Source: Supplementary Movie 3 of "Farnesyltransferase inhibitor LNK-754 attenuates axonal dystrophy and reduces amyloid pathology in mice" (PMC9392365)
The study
The authors test two farnesyltransferase inhibitors, LNK-754 and lonafarnib, in mouse models of Alzheimer's amyloid pathology, and use cultured neurons to examine what the drugs do to endolysosomal organelles.

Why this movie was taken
It is the lonafarnib member of a set of three; the other two show vehicle (DMSO) and LNK-754. Wild-type mouse primary forebrain neurons were grown for 7 days, then given 10 nM lonafarnib for 48 hours. The medium was replaced with conditioned medium from untreated neurons, and 25 nM LysoTracker-Green, which labels acidified late endosomes and lysosomes, was added for 30 minutes before live imaging. It is a single panel; the dye appears to be displayed as dark puncta on white, as in the paper's related figure. The methods describe widefield time-lapse with 1-s exposures every minute for no more than 30 minutes; the file has 27 frames, but its exact interval is not confirmed. No clock, scale bar or labels are visible in the frames supplied.

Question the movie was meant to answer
How are LysoTracker-labelled vesicles distributed, and how do they move, if at all, in lonafarnib-treated neurons?

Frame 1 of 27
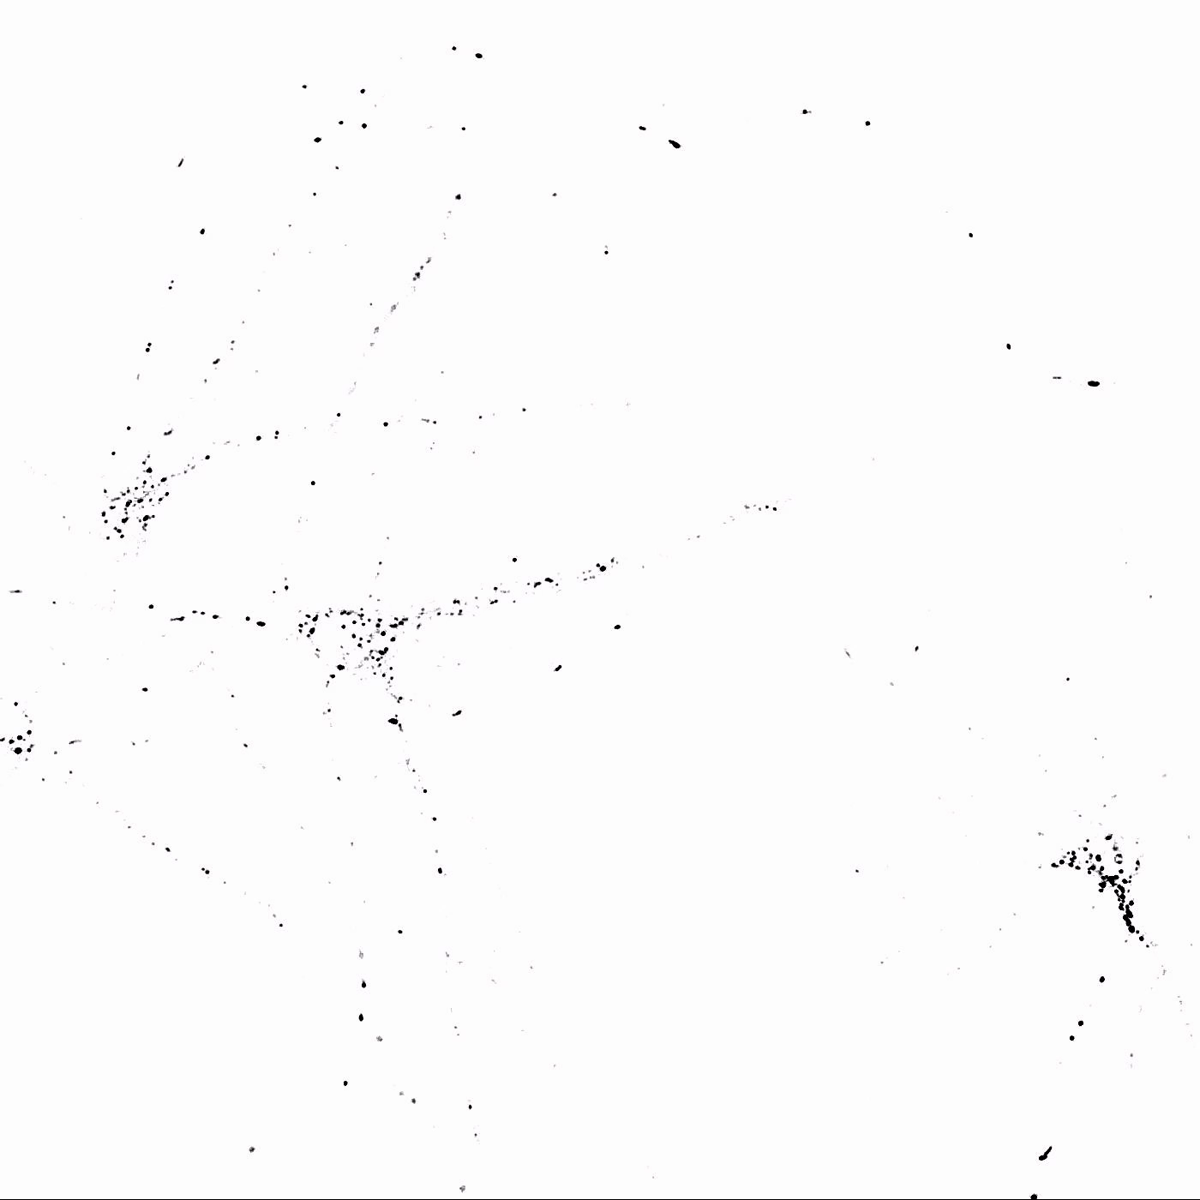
These forebrain neurons depend on long-range traffic to degrade waste. Late endosomes and lysosomes ride microtubules, carried outward mainly by kinesins and back by dynein, and in other neurons the most acidic, degradative ones gather near the soma. Proton pumps (V-ATPases) acidify their lumen, where LysoTracker, a weak base, becomes protonated and trapped; each punctum therefore reports an acidic compartment, not necessarily a mature lysosome. Lonafarnib blocks attachment of the farnesyl lipid that anchors Ras, Rheb and a limited set of other proteins to membranes. The Rab GTPases that steer lysosome transport carry a different lipid, geranylgeranyl, added by another enzyme (PMC9141697), so any effect on transport would probably be indirect. The movie asks where these organelles sit and whether they move after 48 hours of drug.

At this moment the neurons still maintain acidic organelles in both compartments. Three cell bodies, plus a fourth cut by the field's edge, hold dense clusters, while single-file puncta trace otherwise invisible neurites for several soma lengths, including a well-populated process leaving the central neuron. Isolated distal puncta probably lie in thin axons or dendrites, which this dye cannot distinguish. A few elongated profiles could be tubules, touching vesicles or organelles that moved during the exposure. One frame cannot show transport, and without the vehicle movie this distribution cannot be attributed to lonafarnib.

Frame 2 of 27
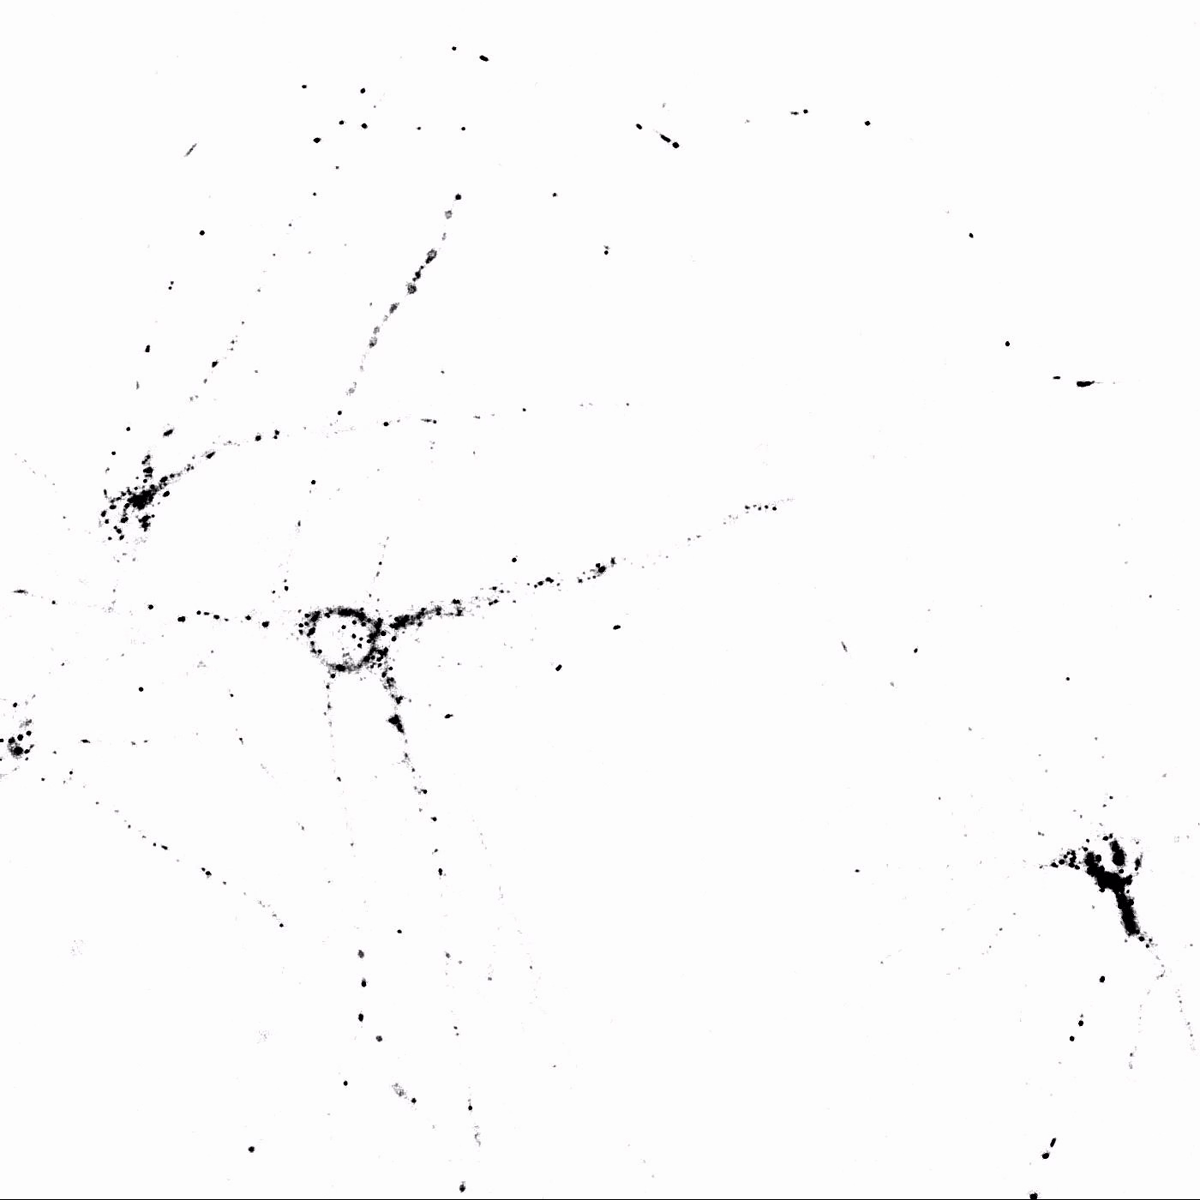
The neurons keep most of their acidic organelles in place over this step, while a minority shift along neurites. The distal row in the central neuron's long process and many isolated puncta hold position, suggesting tethered or paused organelles. A few elongated profiles, including one far from any visible soma on the right, move slightly or change shape, consistent with short microtubule-based runs. Their polarity and speed cannot be assigned.

LysoTracker signal also fills the somata and proximal processes more densely, and in the central neuron it outlines a ring around a paler area, probably the nucleus, with acidic organelles packed in the surrounding cytoplasm. Puncta within the pale area probably lie above or below the nucleus. Because the fainter material appears in several cells at once, a change in focus or display threshold is likelier than sudden acidification or mass transport into the soma, so I would not count it as a lonafarnib response.

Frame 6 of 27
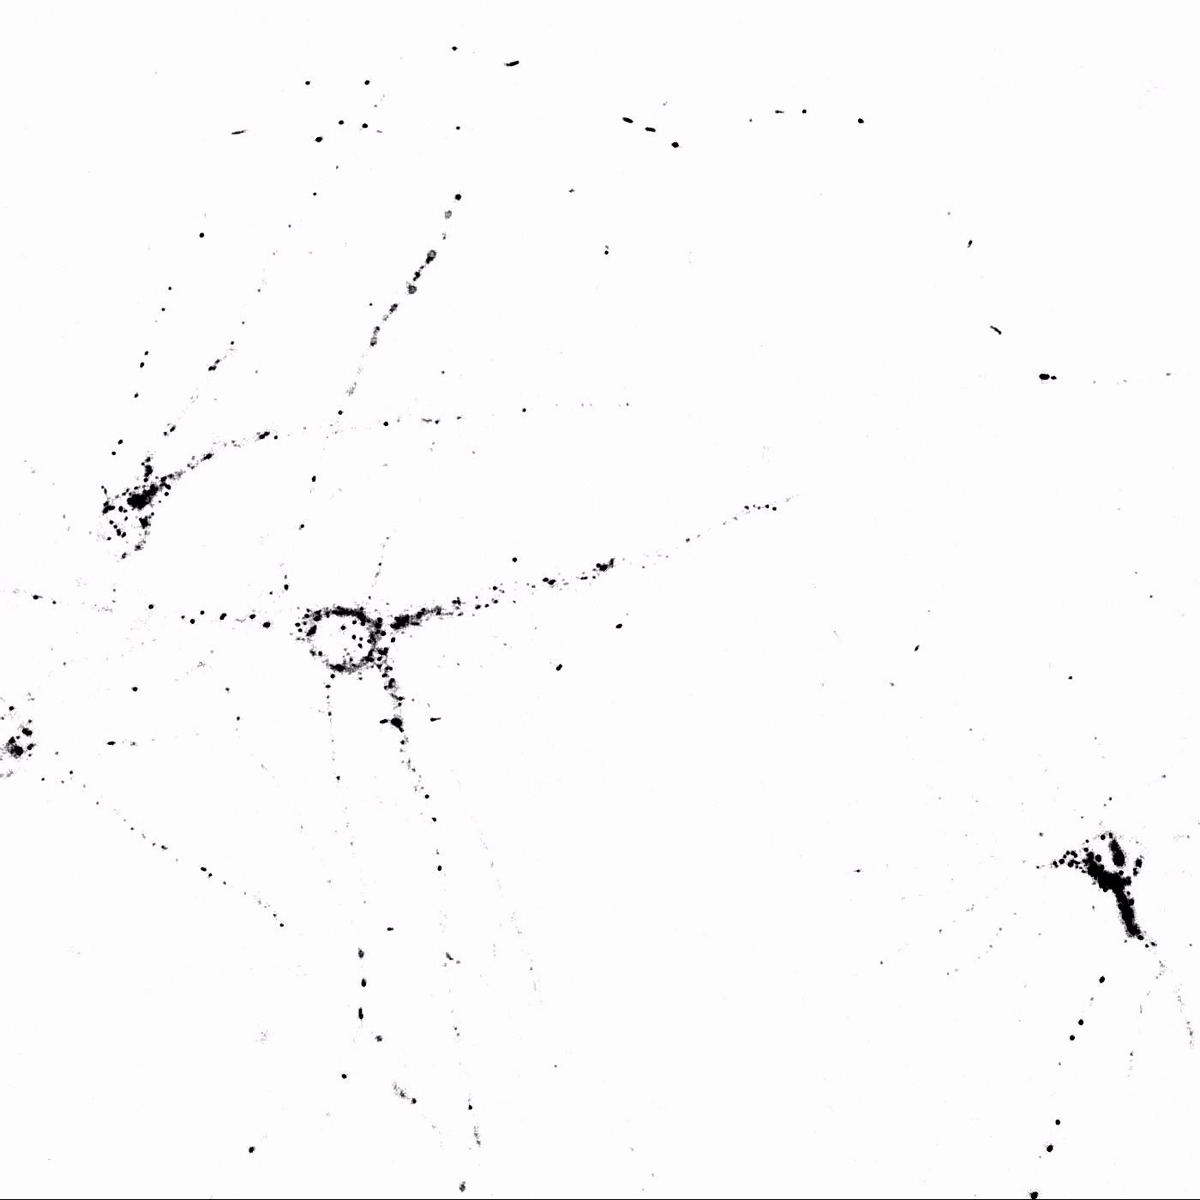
A small group of acidic organelles is running along neurites in sustained, directed journeys, while most hold position, so processive transport persists after 48 hours of lonafarnib. One organelle in the neurite to the left of the central neuron advances in nearly equal steps toward its soma, and the large distal profile on the right keeps moving left, while a small faint organelle on the same line travels the opposite way. Beside the cell cut by the field's edge, another runs away from that soma, a tentative kinesin-driven run if the neurite is its own. Below the right-hand neuron, one of a close pair pulls away toward that cell body, probably by dynein, then slows.

Several organelles appear round when slow and stretched along their path when moving, favouring motion blur over the tubules I suggested earlier. Because the stretch is an appreciable part of one step, the interval may be closer to the 1-s exposure than a minute, which would fit motor-driven speeds. Perinuclear clusters stay in place as a whole, probably reflecting crowding or tethering, although separate puncta in the upper-left soma shift locally.

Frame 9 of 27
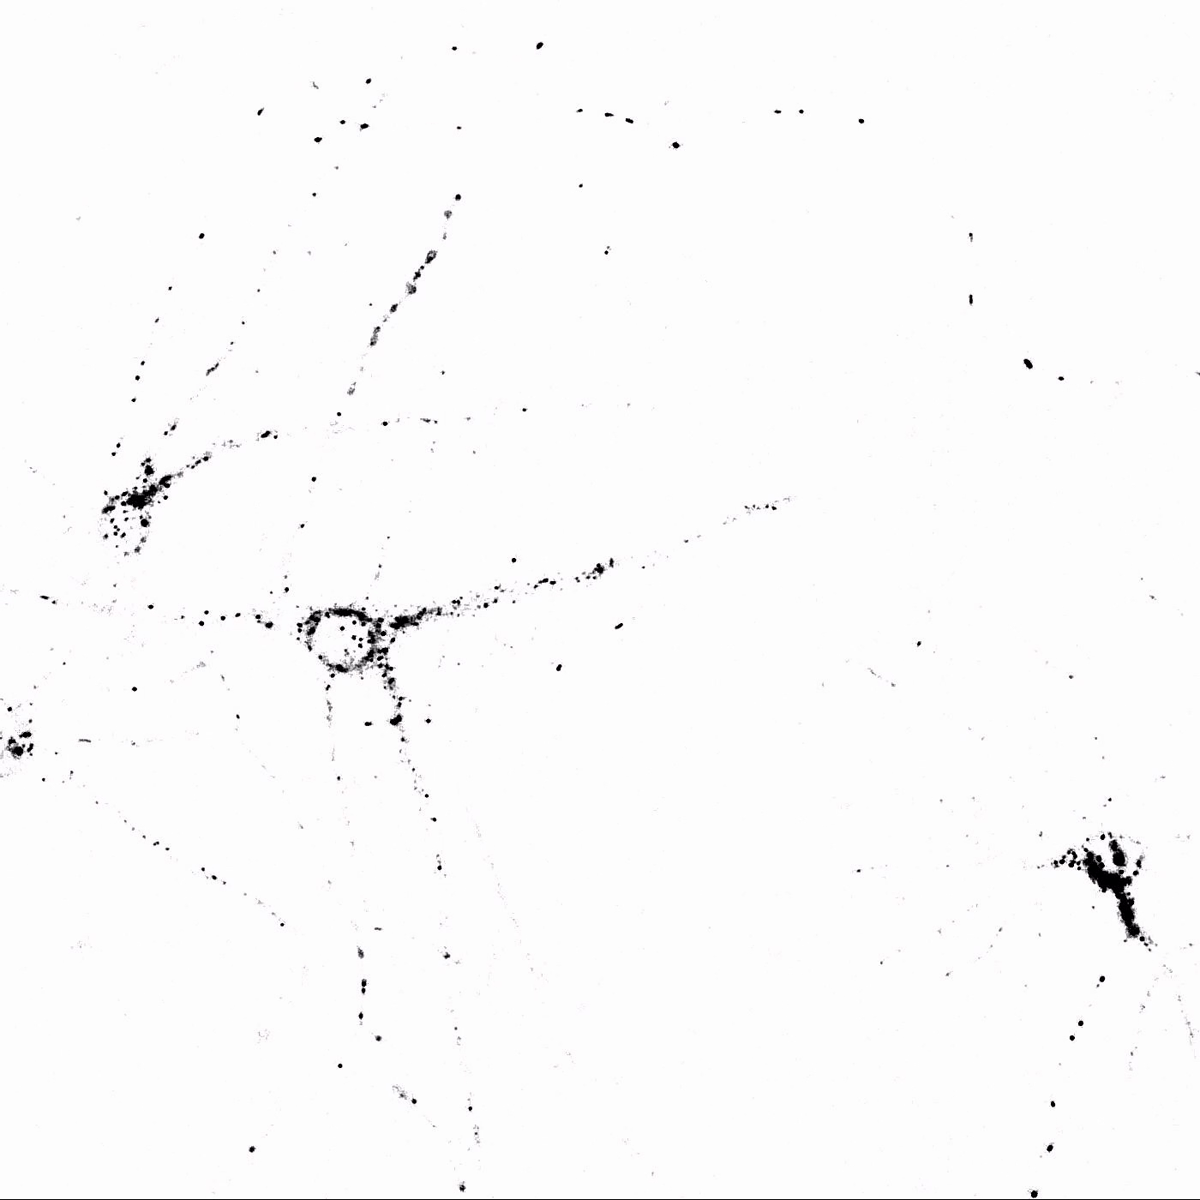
The neurons keep moving acidic organelles along shared tracks. At the upper right, an organelle rounds a bend that the large profile is now approaching along what looks like the same neurite, leaving a smaller companion behind. The faint organelle going the other way leaves the field, so this route carries cargo in both directions; that is compatible with an axon, where outward and inward motors share uniformly oriented microtubules, but does not identify one.

The organelle below the right-hand neuron moves closer to that cell body while its neighbours stay put. Near the cell cut by the field's edge, the organelle that had been moving outward turns back toward that soma, stretching as it speeds up. One organelle can thus reverse, probably by switching between opposing motors, or between oppositely oriented microtubules if this is a dendrite. Two puncta beside the central neuron's lower process move left in line across it, so they probably occupy a crossing neurite.

The organelle in the left neurite is still creeping somaward. The perinuclear clusters and many distal puncta stay fixed, so lonafarnib-treated neurons have a mobile minority alongside a mostly stationary pool.

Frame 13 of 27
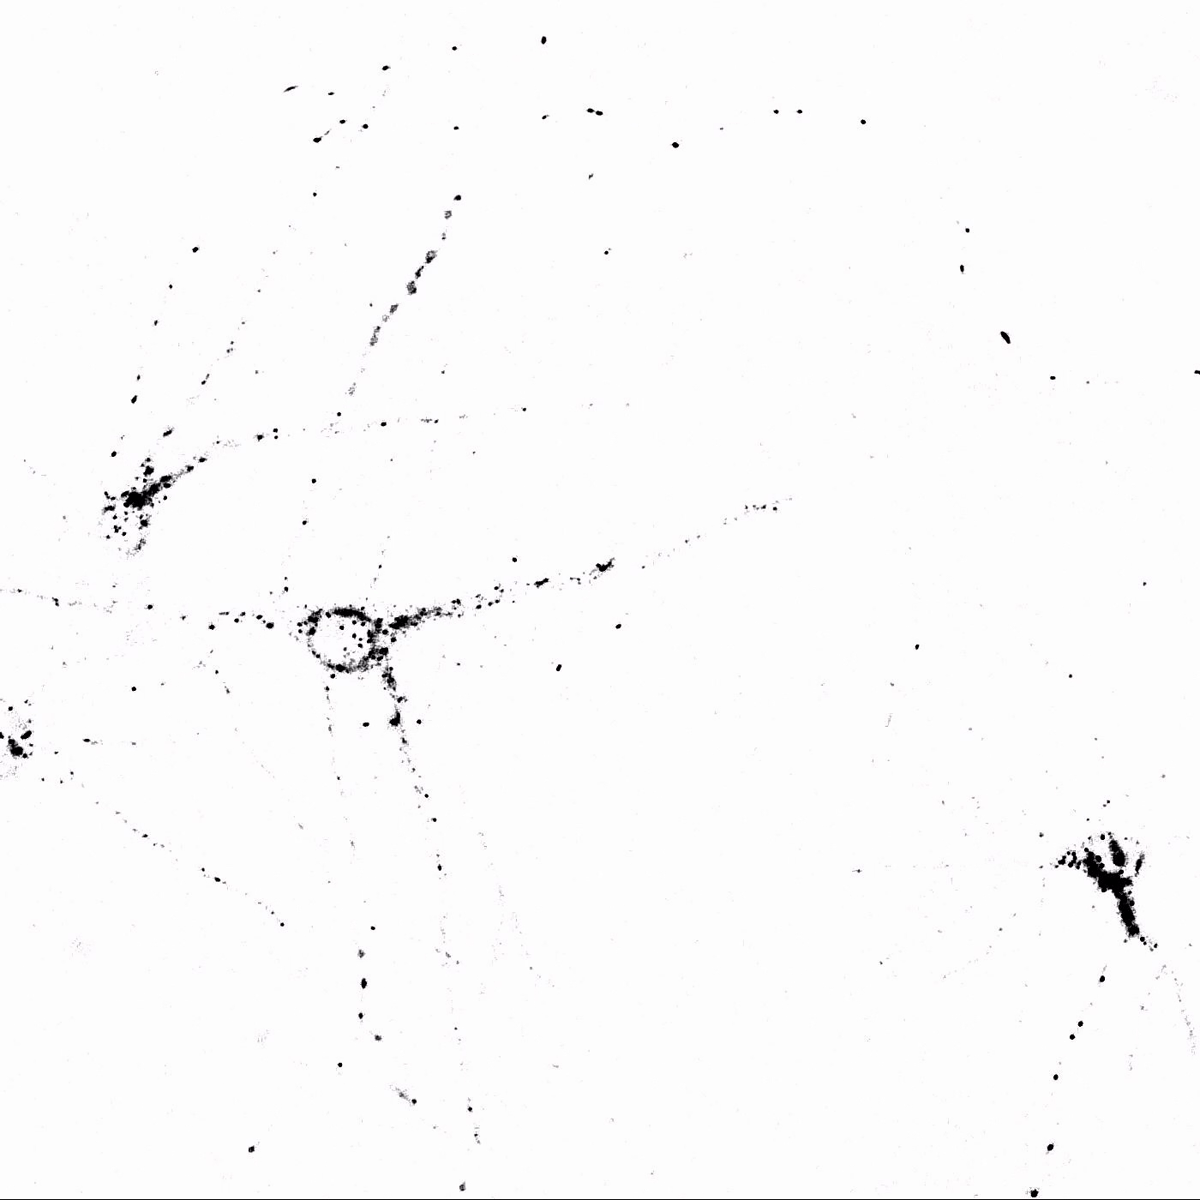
The neurons run several acidic organelles at once, each at its own pace. At the upper right, the large profile advances in nearly equal steps behind an organelle that continues around the bend, while the small companion barely moves. Along the top, three organelles move left together and the rearmost closes on the next, as others in line hold still. Motors therefore seem to be engaged organelle by organelle rather than the whole neurite switching on.

In the process rising from the upper-left neuron, two organelles creep somaward, and one reaches a stationary neighbour so that they appear as one larger body. That could be docking, fusion or overlap. Nearer the same soma, another reaches a parked organelle on its path. Near the upper left of the field, an organelle rests, then runs and stretches. The organelle below the right-hand neuron keeps approaching its soma.

The organelle near the edge-cut cell runs somaward to about frame 11, then turns outward again and ends almost where this interval began. This second reversal suggests that motors of opposite direction compete or alternate on the same organelle. Somatic clusters remain in place.

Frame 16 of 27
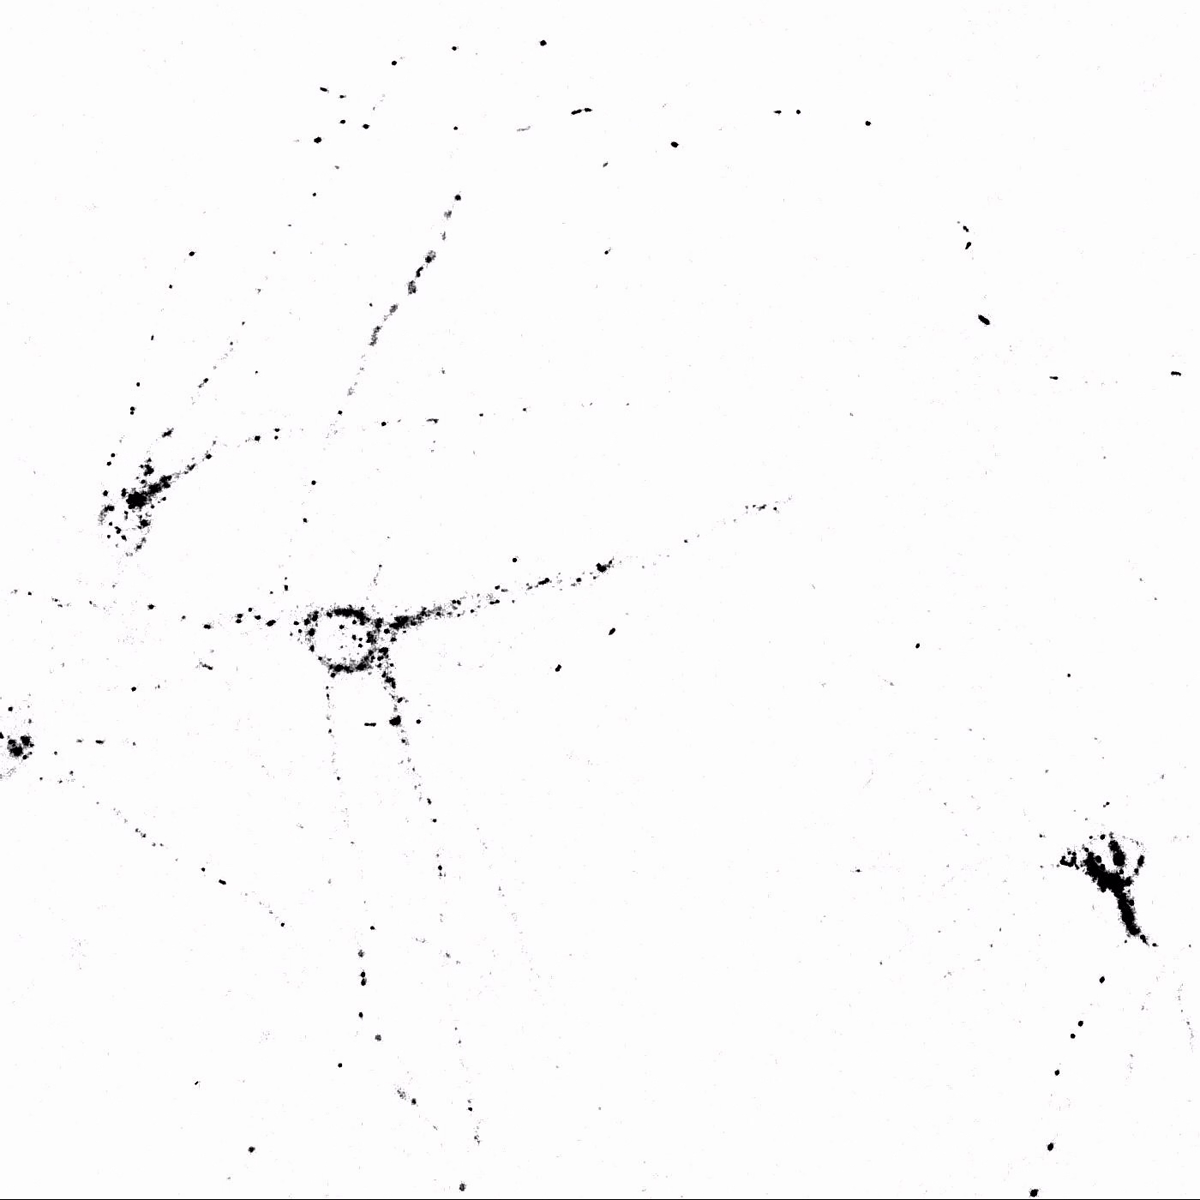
The neurons carry acidic organelles both ways through the field, and individual organelles switch between pausing and running. At the upper right, the large profile keeps its steady pace while the organelle ahead runs toward another companion, which wavers around one spot. A further organelle enters from the right edge, its steps lengthening, on a line that appears to feed the same route and in the same direction as the large profile.

Along the top, a close pair moves left until the rear member stalls, while the organelle that began running near the upper left continues right, probably on a differently oriented neurite. Beside the edge-cut cell, the organelle that reversed now moves steadily away from that soma, a tentative kinesin-driven run if the neurite is its own.

The enlarged body in the upper-left neuron's rising process creeps somaward and now looks like two touching puncta, weakening fusion. Lower in that process, the organelle that had reached a parked one emerges on the somaward side and moves on, leaving the parked one in place: it slipped past. The run below the right-hand neuron has nearly stalled; somatic clusters hold.

